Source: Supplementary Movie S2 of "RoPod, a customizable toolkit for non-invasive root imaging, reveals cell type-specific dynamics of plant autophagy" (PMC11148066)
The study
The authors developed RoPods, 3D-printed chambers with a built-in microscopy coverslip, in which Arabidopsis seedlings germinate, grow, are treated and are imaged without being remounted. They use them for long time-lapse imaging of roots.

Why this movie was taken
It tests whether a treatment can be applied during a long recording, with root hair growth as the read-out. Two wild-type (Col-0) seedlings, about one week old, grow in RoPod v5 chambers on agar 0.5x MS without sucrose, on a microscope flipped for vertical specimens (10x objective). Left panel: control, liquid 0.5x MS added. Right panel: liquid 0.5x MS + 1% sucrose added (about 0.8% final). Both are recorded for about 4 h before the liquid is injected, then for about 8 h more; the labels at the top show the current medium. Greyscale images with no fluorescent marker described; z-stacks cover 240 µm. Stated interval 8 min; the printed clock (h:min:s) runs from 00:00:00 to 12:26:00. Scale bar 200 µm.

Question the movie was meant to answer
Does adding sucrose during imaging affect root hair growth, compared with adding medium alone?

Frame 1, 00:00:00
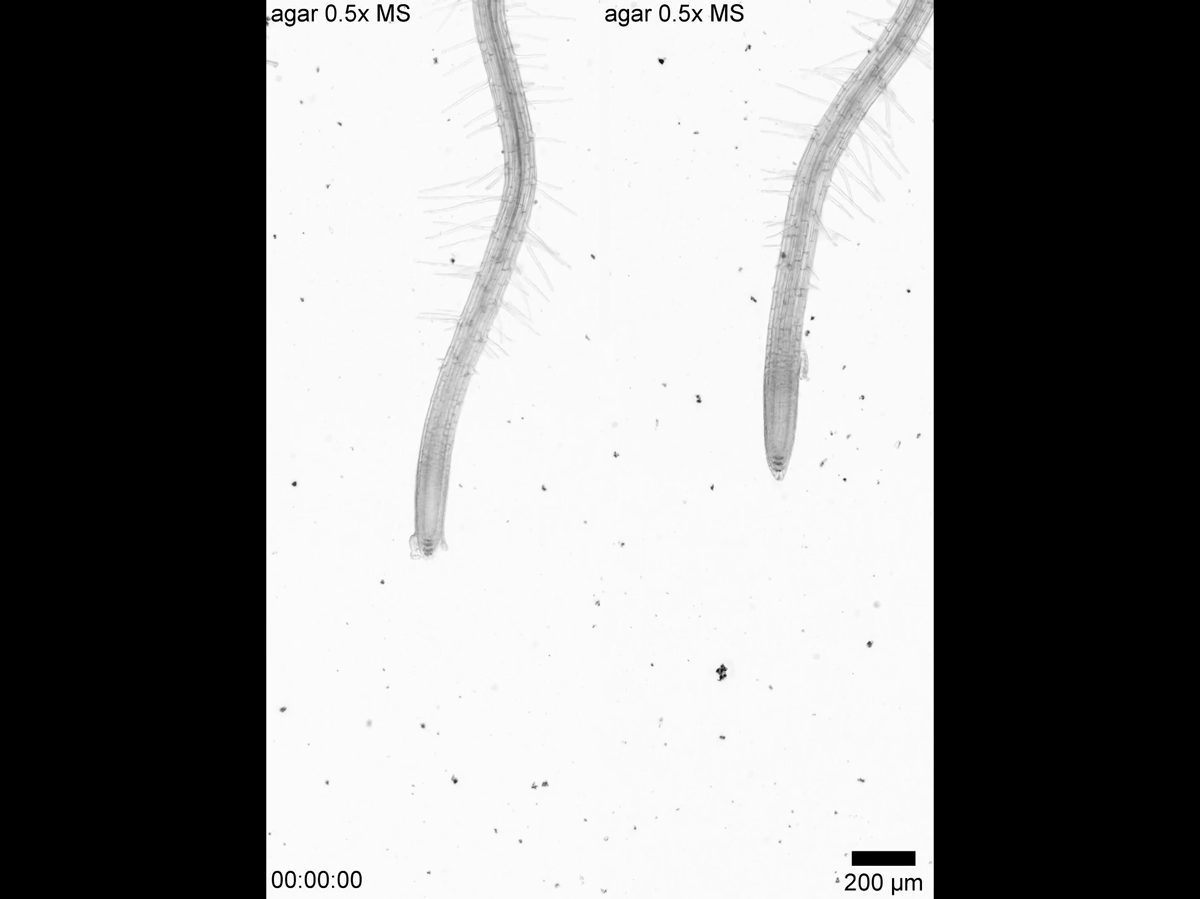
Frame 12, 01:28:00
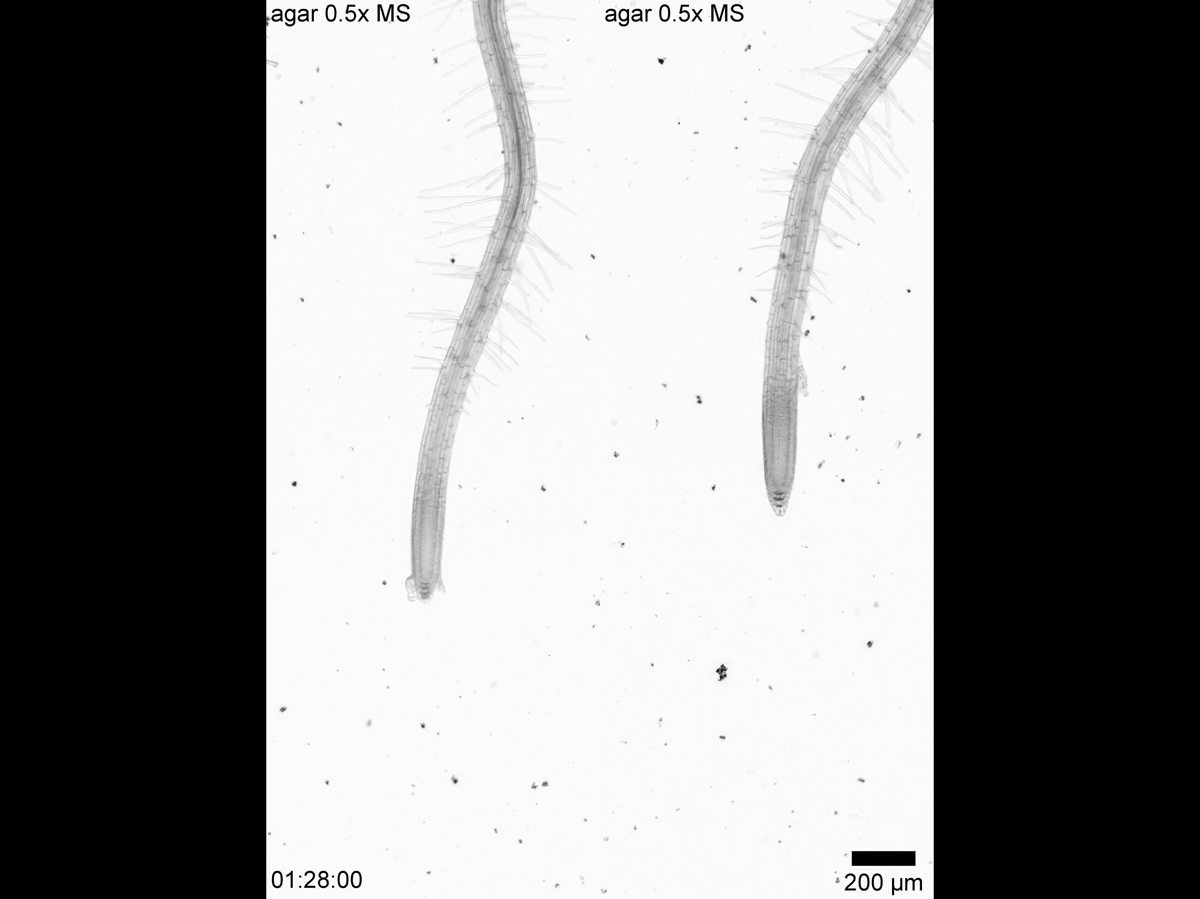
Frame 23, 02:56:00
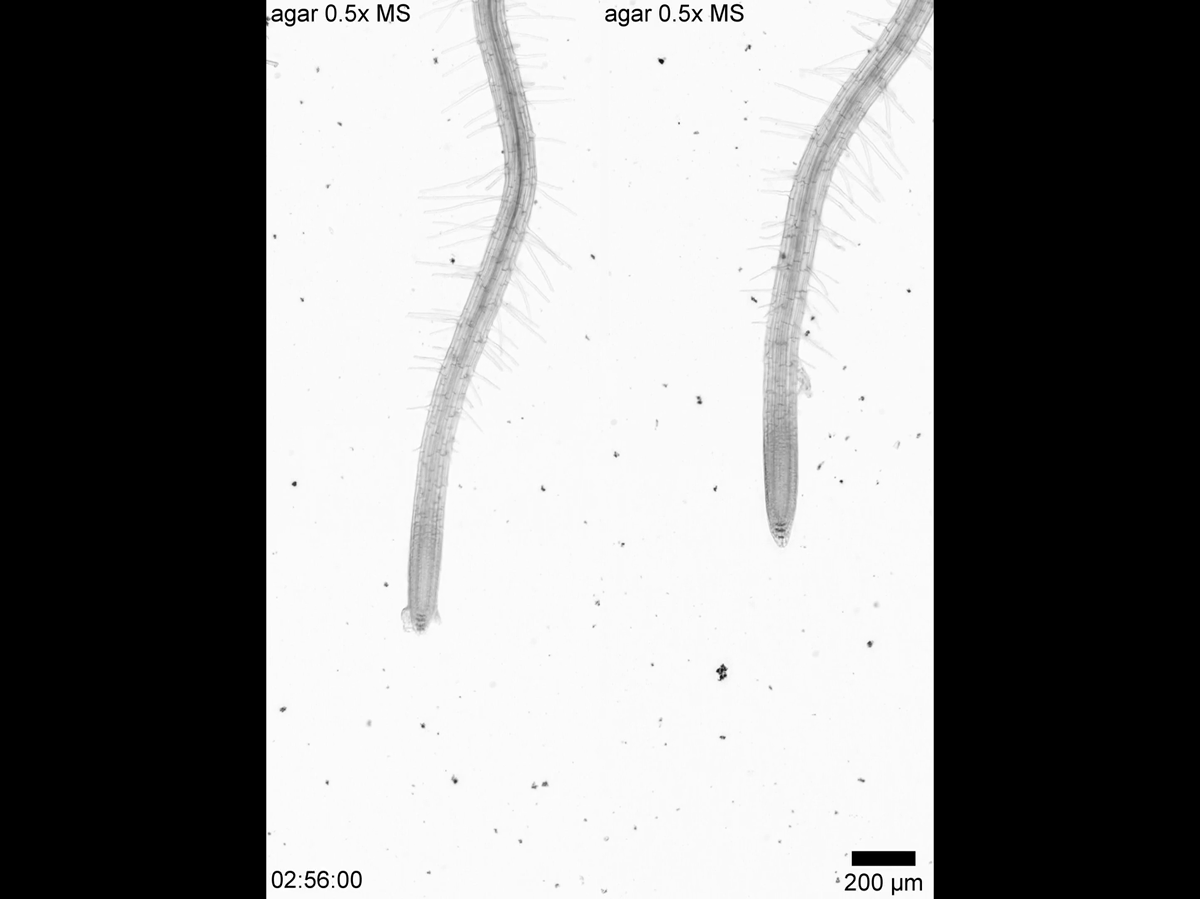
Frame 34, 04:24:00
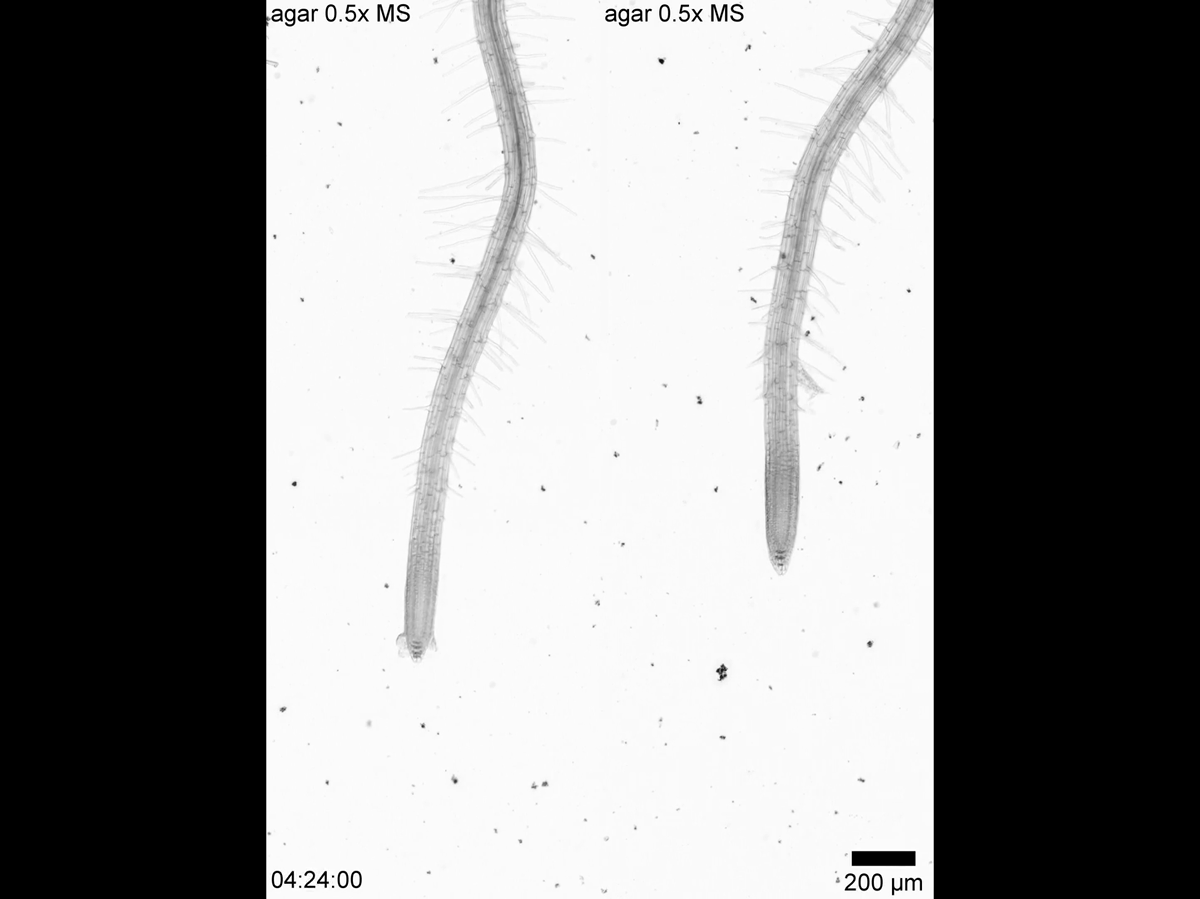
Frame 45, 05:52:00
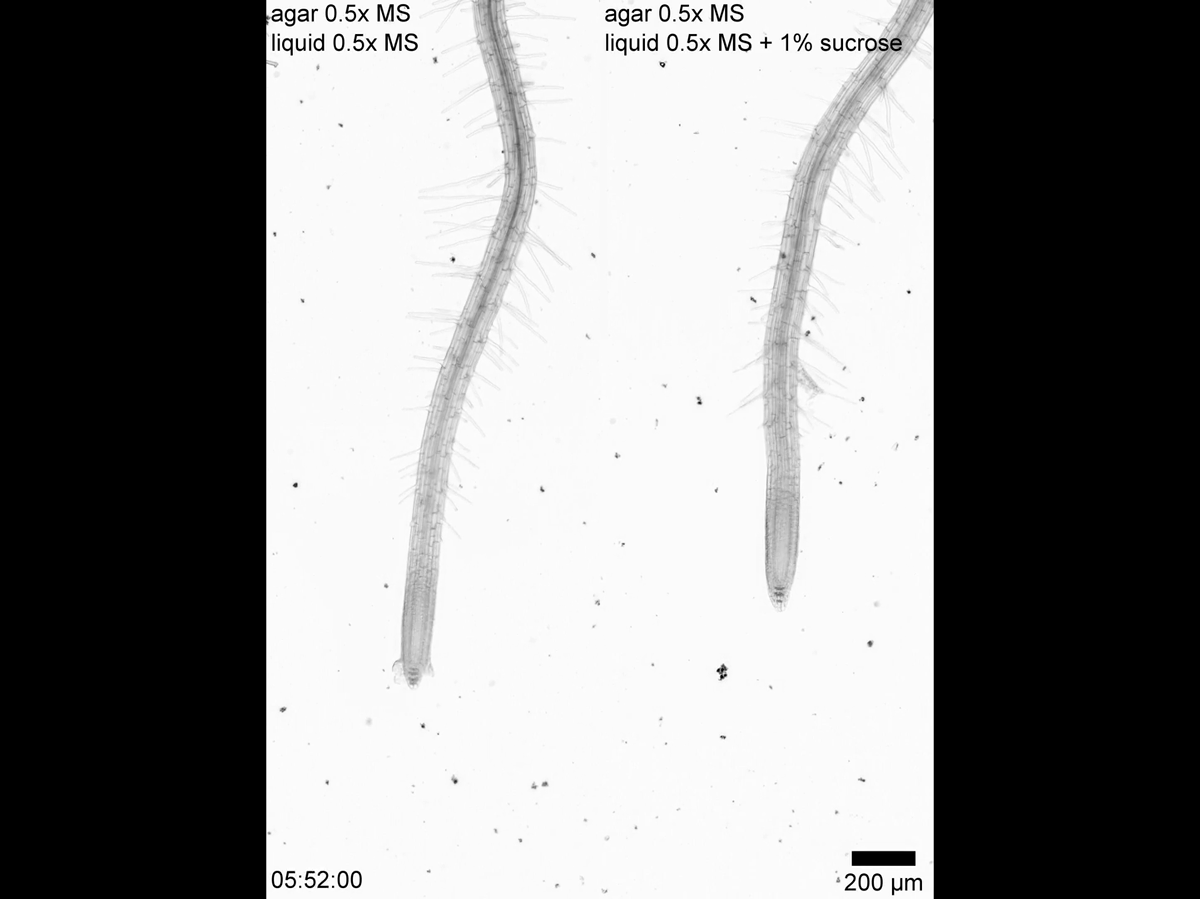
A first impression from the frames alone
Growing root appears to draw its surroundings inward from both sides as the tip passes. Seen: particles on opposite flanks shift in opposite directions, each toward the root, by roughly 10-15 µm (estimated by eye from contact sheets). The pair near the early tip moves mainly in the first four hours. The cluster farther along stays still until the tip approaches, then shifts between about 06:24 and 10:00. Opposite signs exclude stage drift, and the first pair moved before liquid was added. Established: a penetrating body is expected to push material outward at its flanks, so inward motion is not the simplest expectation. Inference: the gel may tent over the root as it wedges along the coverslip, the root may withdraw water and shrink the gel locally, or hairs may pull on it. Motion seems to begin at the bare tip, which argues against hairs as the first cause. This would turn dust into a force or water-uptake sensor.

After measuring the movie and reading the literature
Growing roots draw nearby specks inward
As Arabidopsis root tips push along between agar and glass, 29 of 30 tracked specks within about 0.4 mm of two roots shifted roughly 1.5 to 14 micrometres toward the root; the cause was not tested, but the root lifting the gel is the likeliest.

A pushing root tip should shove its surroundings aside. Here specks beside its path move toward it instead.

What was not tested comes first. The frames are projections, so lifting of the gel cannot be seen, and no experiment on hairs, water or adhesion was possible. The right-hand chamber also drifts: specks well ahead of the tip shift together by up to 4.9 µm. My first totals for that root contained this drift.

After removing it, 29 of 30 specks within 430 µm of the two root axes moved inward by more than 1 µm as the tip passed: 13 of 14 by the control root and 16 of 16 by the sucrose root. The exception is an out-of-focus disc. Beyond 430 µm only 2 of 6 moved inward, so the effect is local. Most specks closer than about 300 µm moved 6-14 µm; those farther out moved 1.5-4.8 µm. The reader's early pair moved 12-13 µm before any liquid was added. The dark cluster and its opposite neighbour closed by about 26 µm, a figure that shared drift cannot change.

The motion belongs to the tip: almost none while it is 200-400 µm short, then a median of 4.1 µm as it passes. In the control root, where drift is negligible, the halfway point comes later farther out. In the sucrose root this delay is weaker and one measure of it is not significant.

A third root, in the screen recording of Movie S4, repeats the convergence: 30 of 31 passed specks moved inward before correction, and both flanks still converge after it. In that movie twelve other specks share only a rigid shift. I infer that they sit on the glass while the moving specks sit in the gel, though dirt in the optics is possible.

The likeliest cause is mechanical. Roots grow between agar and cover slide, and a body about 110 µm wide must lift or indent the gel and draw its lower surface inward. Whether the gel peels from the glass or only deforms is undecided; the fall-off with distance fits simple indentation well. Hairs are not the first cause, because motion starts at the bare tip. Water uptake is less likely but not excluded.

The source paper does not report this in the text read, Figs 1 and 4 or Fig. S3. The nearest work opened measured sand displaced around maize roots. What remains new is inward motion at an agar-glass face, counted in three roots of one assay. Beads on the glass and in the gel, with z-stacks, would decide the mechanism.

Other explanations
1) Indentation of intact compressible gel, no peeling: predicts inward surface motion falling with distance, which the corrected data fit well; an outward delay could come from slow drainage. About 22%, and a form of lifting without debonding.
2) Water uptake shrinking gel: convergence fits. Against: most near specks pass half their motion when the tip is about 50-130 µm past, ahead of the main elongation zone (general knowledge), then level off. Not excluded; about 8%.
3) Root hairs pulling: motion starts at the bare tip and the short-haired control shows it. About 2% as first cause.
4) Mucilage or friction drag: may explain forward motion (corrected axial medians +2.3 to +7.6 µm), not inward motion. About 4%.
5) Drift, stitching, focus: real, and it inflated the right root's left flank; after correction 29/30 remain. About 3%.
6) Sucrose or osmosis: the early right pair moved before injection and the control root repeats it. About 1%.

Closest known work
Nearest opened: PMC8593153, maize roots in sand by X-ray CT and image correlation. Same: displacement and strain of the medium around growing roots (shear, dilation near the root, compaction farther out in looser sand). Differs: 3D granular medium, daily scans. Left as new: specks at an agar-glass face moving toward the root, timed to tip passage.
PMC4753853 (opened): maize beside Perspex; soil vectors measured in pull-out, only root tips tracked in growth.
Abstract only: PMC5066484 (deformation of the root itself), PMC9232541 (agar stiffness and root helices), PMC11695795 (circumnutation and penetration resistance).
All 10 searches used; no match found; paywalled work not covered.

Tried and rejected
Uncorrected right-root totals: replaced, because ahead-of-tip specks showed a common shift up to +4.9 µm. Removing a flat 3 µm against every flank (worst case) left fewer above 1 µm: left root 3/7 and 3/9, right root 9/15 and 5/5; too harsh for the left chamber, whose measured shift is 0.1-0.3 µm, but it shows that many moves are small. Reach to 500 µm: withdrawn (2 of 6 beyond 430 µm). Fixed-threshold onset replaced by fractional times, where the right root's 15% lag is not significant; these were not redone after drift correction. Hair-zone vectors dropped. S4 first pass clipped vectors; in the second, 8 of 63 specks fitted neither group, several being mismatches. Speck contrast showed no systematic focus change.

